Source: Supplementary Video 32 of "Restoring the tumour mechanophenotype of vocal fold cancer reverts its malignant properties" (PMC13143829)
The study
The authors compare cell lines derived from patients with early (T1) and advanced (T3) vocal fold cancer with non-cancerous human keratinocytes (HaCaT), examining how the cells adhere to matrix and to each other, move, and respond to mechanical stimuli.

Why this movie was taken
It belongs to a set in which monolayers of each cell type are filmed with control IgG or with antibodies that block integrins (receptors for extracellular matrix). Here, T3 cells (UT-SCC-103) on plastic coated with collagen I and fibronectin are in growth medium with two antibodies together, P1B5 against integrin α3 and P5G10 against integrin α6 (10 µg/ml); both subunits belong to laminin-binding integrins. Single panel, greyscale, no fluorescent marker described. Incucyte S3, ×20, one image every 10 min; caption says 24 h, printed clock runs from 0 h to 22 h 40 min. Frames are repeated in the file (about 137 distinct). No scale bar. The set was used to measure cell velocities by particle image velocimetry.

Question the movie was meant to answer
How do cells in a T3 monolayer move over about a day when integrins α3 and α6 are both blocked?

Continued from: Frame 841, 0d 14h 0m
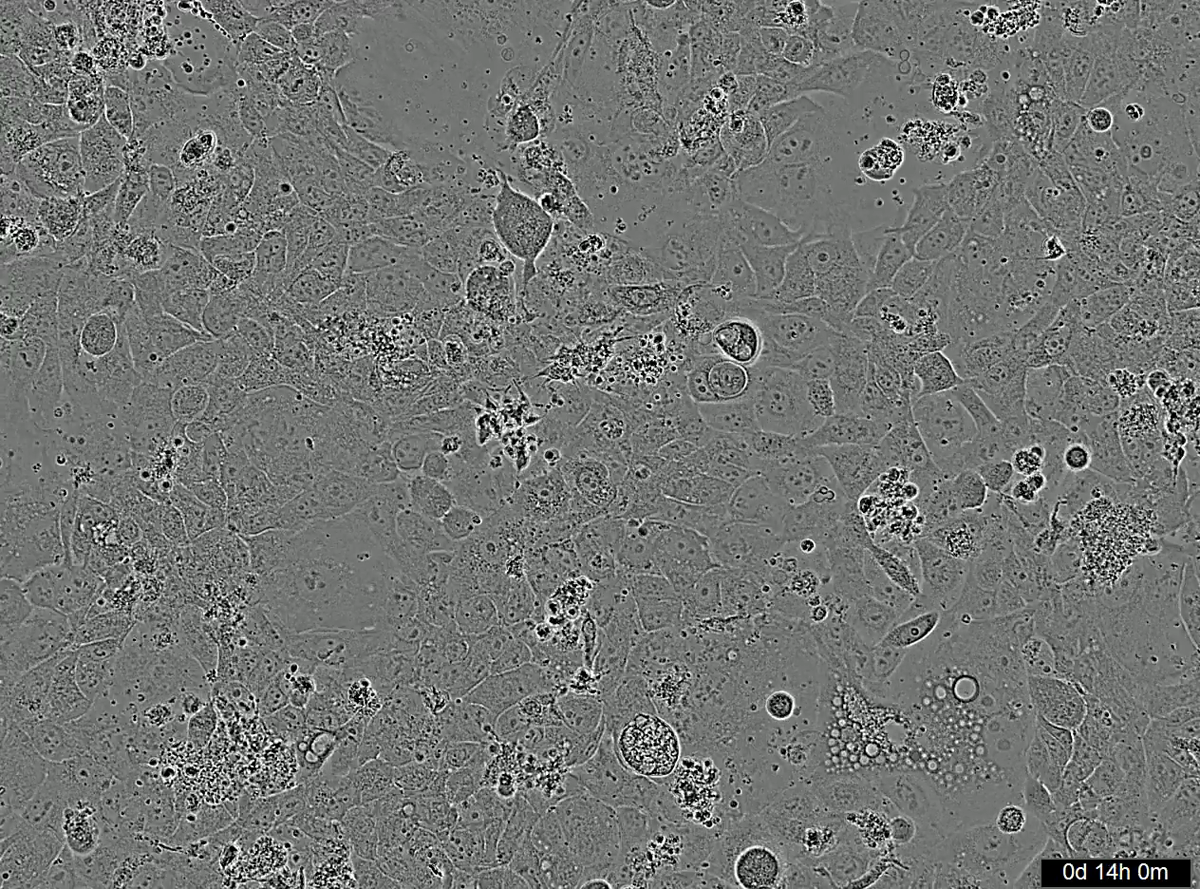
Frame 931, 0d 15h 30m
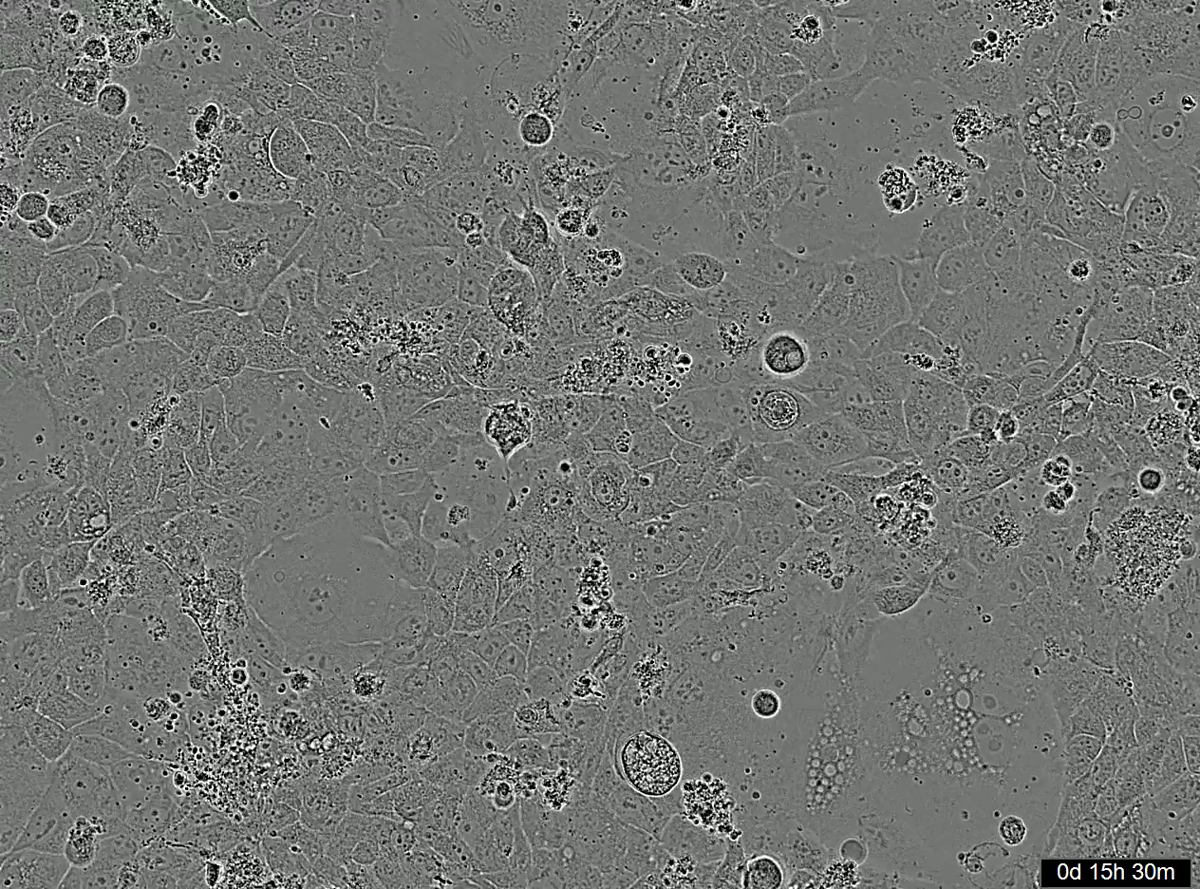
The sheet keeps dividing, and its large, slowly rounded cells still end abruptly. The upper-central teardrop, drawing in since before 14h 0, becomes a tailed sphere, then breaks into dark lobes between 15h 0 and 15h 10. By 15h 30 the lobes are angular and still attached, fitting multipolar division followed by respreading, but its spiky outline leaves death possible.

Smaller cells are faster. Right of centre, one cell appears as a joined pair at 14h 30, turns spiky by 14h 40 and is largely flat by 15h 0. A neighbouring polygonal cell rounds up and yields two or three round cells by 15h 0, most of them flattened by 15h 30.

The large vacuolated cell's vacuoles separate into two groups across a smooth, thin area. Because many remain distinct, respreading now looks likelier than leakage, though two cells moving apart could look similar.

Near the centre, the round body enclosed in a flat cell since about 10h 50, where the pressed daughters had lain, turns granular by 15h 30, perhaps an engulfed sister or neighbour being degraded.

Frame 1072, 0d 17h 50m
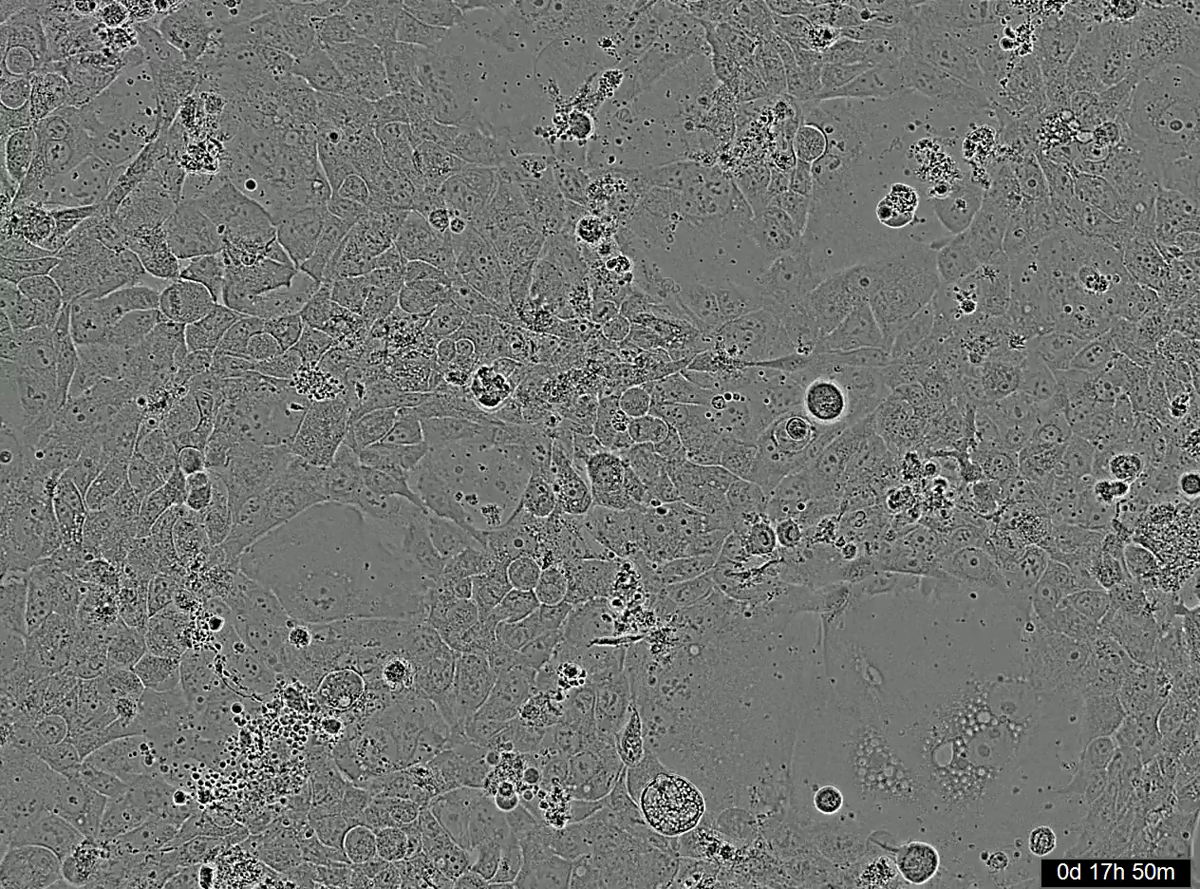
The sheet keeps combining efficient division with strain. The upper-central lobes flatten by 15h 50, favouring multipolar division over death. Nearby, an oval cell shows a banded middle, probably a metaphase plate, at 15h 50, is two cells by 16h 10, and its daughters begin spreading by 16h 30. A cell beside the vacuole-bearing sphere, now right of centre, stretches into a spindle by 17h 0, forms a joined pair at 17h 20 and flattens by 17h 50. Its taut processes probably preserve anchorage during mitosis, with matrix grip recovering despite both antibodies.

A smaller round cell in the upper centre, rounded since about 14h, breaks down into a granular clump between 17h 20 and 17h 50, probably dying. The vacuole-bearing sphere is a different cell and persists undivided. The enclosed round body shrinks to a dense core in a clear space, strengthening the case for an engulfed cell being degraded.

In the upper left, small gaps open between stretched cells after 17h 0, so contraction still separates neighbours. The two vacuole groups stay distinct, moving closer together, leaving one cell or two unresolved.

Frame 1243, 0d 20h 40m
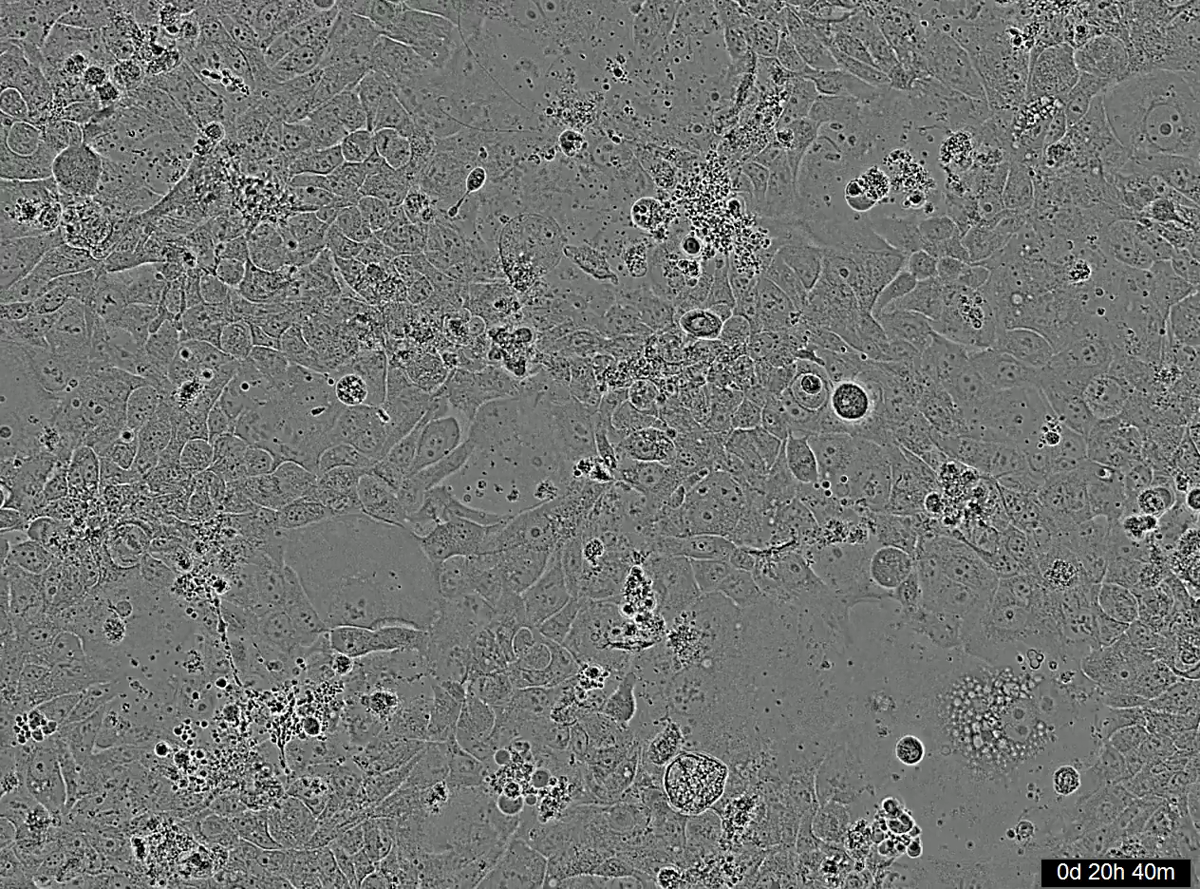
The sheet is closing gaps and still dividing while other cells break up. The upper-left gaps are closed by 20h 40, so opening there was temporary. At the upper-right bare area, a round cell appears at 19h 10 and a pair occupies its place by 19h 40. The probable daughters are stretched among spread cells by 20h 40. Above the large smooth cell left of centre, a spindle-shaped cell becomes a small round pair by 19h 40 and flattens by 20h 10. Regrip still follows division with both antibodies present.

The two vacuole groups merge after 17h 50 and encircle a clear, probably nuclear, centre by 20h 40. One cell regathering its contents now looks likelier than two, although fusion is possible.

A droplet mass appears in the upper centre between 19h 40 and 20h 10, probably as a cell dies. The sphere near the lower edge becomes a cluster of globules by 20h 40, from apoptosis or multipolar division. The central-right sphere remains undivided, and the dense body beside it still sits in its clear space.

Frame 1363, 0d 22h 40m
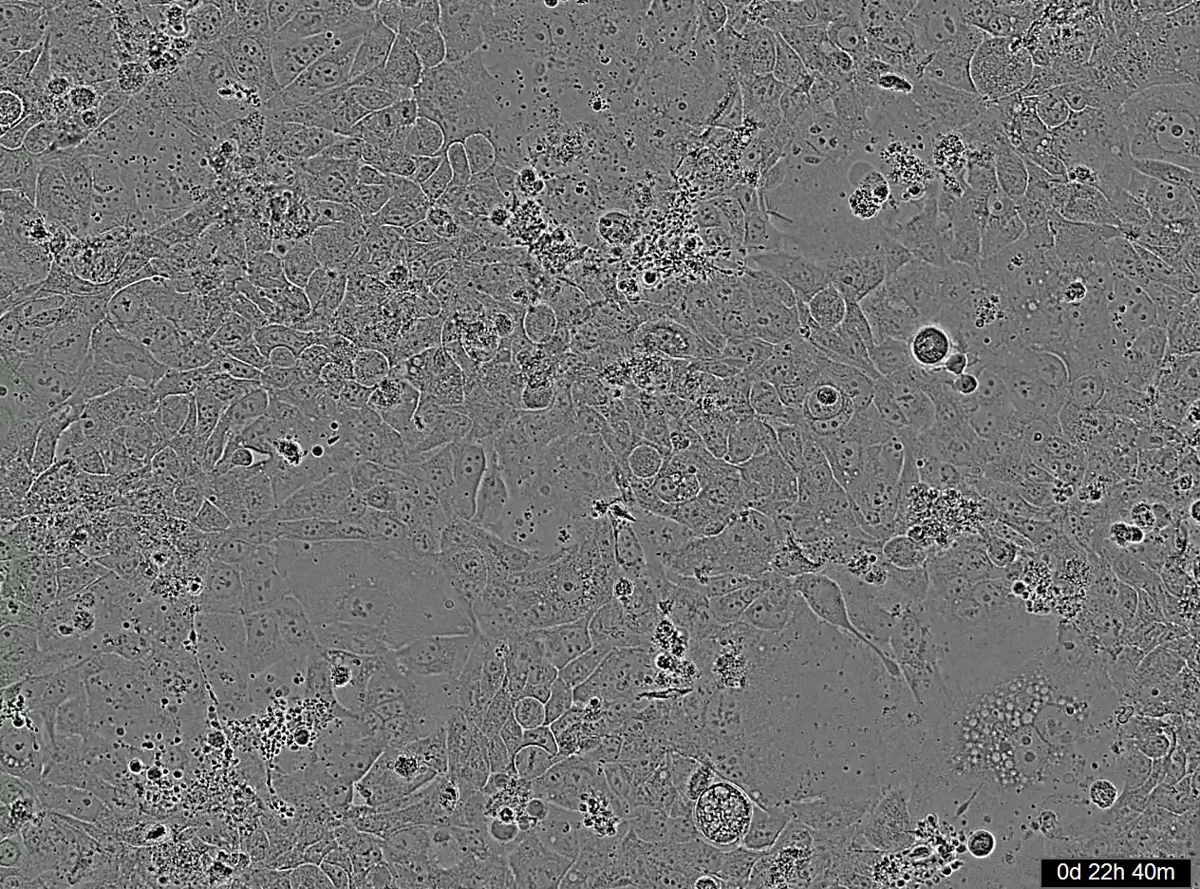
The sheet ends the recording still attached and dividing, its motion local rather than one shared flow, with different regions moving in different directions. Right of centre, an oval cell splits by 21h 0 and its daughters flatten by 21h 20. A round cell at the lower-right bare area loosens by 21h 0 and flattens; by 22h 40 a long-tailed cell extends into that space, so spreading and traction persist, perhaps through collagen and fibronectin receptors. The bright oval above the centre fades and flattens after 21h 20 without visible division; mitotic slippage would fit, but so would a cell pressed among its neighbours.

The vacuole-bearing sphere right of centre shifts up and away from the dense enclosed body, which moves much less. It has stayed round and undivided since the first frame, more than 22 h, so lost anchorage or a dead or arrested cell lying on the sheet is far likelier than an ordinary delayed mitosis. Near the lower edge, the globule cluster becomes a spiky clump, favouring apoptosis. Another droplet mass appears left of the upper-central debris by 21h 20 and compacts, probably a dying cell.

Blocking α3 and α6 thus did not abolish adhesion or movement; whether it changed velocity requires the IgG control.

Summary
The carcinoma sheet balances contractile pull against adhesion to matrix and neighbours, while division and death continually change that balance. Early openings came mainly from single large cells giving way: a broad thin cell turned granular at 40 min and collapsed by 1 h 10 min, and another, already full of droplets, peeled back by 2 h 30 min. Taut strands then crossed the gaps. Repair became more evident later: neighbours largely covered the lower-left tear by 7 h 50 and much of the upper gap by about 8 h, though contraction still opened small gaps, for example after 17 h.

Small cells rounded up, divided and often respread within 20–60 min, as late as 21 h 20, so attachment recovers with both antibodies present, perhaps through collagen and fibronectin receptors. Not all did: one pair stayed round from 5 h 30 until about 10 h, and another cell left a spiky ball. Large cells rounded for longer and then appeared to divide into several parts, flatten without visible division, or die. Probable deaths left droplet masses throughout. Contractility and receptor use were not measured here.

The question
This movie answers partly. Blocking α3 and α6 left the cells motile: neighbours closed tears, daughters respread, and a long-tailed cell extended into space at 22 h 40. Most motion was local retraction, rounding and gap closure, with slow regional drift from 14 h in the centre and right; the IgG control field drifts similarly, so this is not specific to the antibodies. Where patches could be followed, median local displacement over 30 min was about 11% lower here than in the IgG field. That is one field each, with only about a quarter of patches trackable, so it does not establish slowing. Openings differ more: flat, featureless areas covered about 3–5% of this field at 3–7 h against 0.2% or less in the IgG field. Very thin cells add to that figure, and this field began sparser (3.6% against 1.6%), so replicates and proof of blocking are needed before crediting the antibodies. Continued spreading is informative, because blocking α3 and α6 together nearly stops keratinocytes spreading on deposited laminin-332 (PMC3341393); if blocking worked here, other receptors probably carry the load.

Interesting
1. Giant cells appear to divide into three or more (4 h 10–4 h 40, 6 h 20, 7 h 50, 15 h 10–15 h 50), as does one smaller cell whose three daughters flatten (6 h 0–6 h 30). Some apparent products later break up. Polyploidy with extra centrosomes could both maintain diversity and kill daughters. Moderately sure; test with live chromatin and tubulin labels, centrosome staining and lineage tracking, with and without antibodies.

2. The vacuolated giant cell survives all 22 h 40. Its margin is deeply concave at 7 h 50, its vacuoles lie scattered at 14 h and then regather around a clear, probably nuclear, centre. Vacuole-filled giants also occur in the IgG field, so the antibodies are not needed to produce them. This could mean reversible stress or senescence. Survival is fairly sure, the cause is not; test with dextran uptake, lysosome and senescence markers, and membrane labelling to exclude fusion.

3. A cell-in-cell structure seems to arise from division. A vesicle-filled cell splits at 7 h 20, its daughters stay pressed together, and by 10 h 50 a round body lies within concentric outlines there. It turns granular by 15 h 30, shrinks to a core by 17 h 50 and remains at 22 h 40. This resembles mitosis-linked entosis (PMC5505699), though whether sister or neighbour was engulfed is unclear. Moderately sure; test with two-colour co-culture, confocal sections, LC3 and LAMP1 markers, and ROCK inhibition.

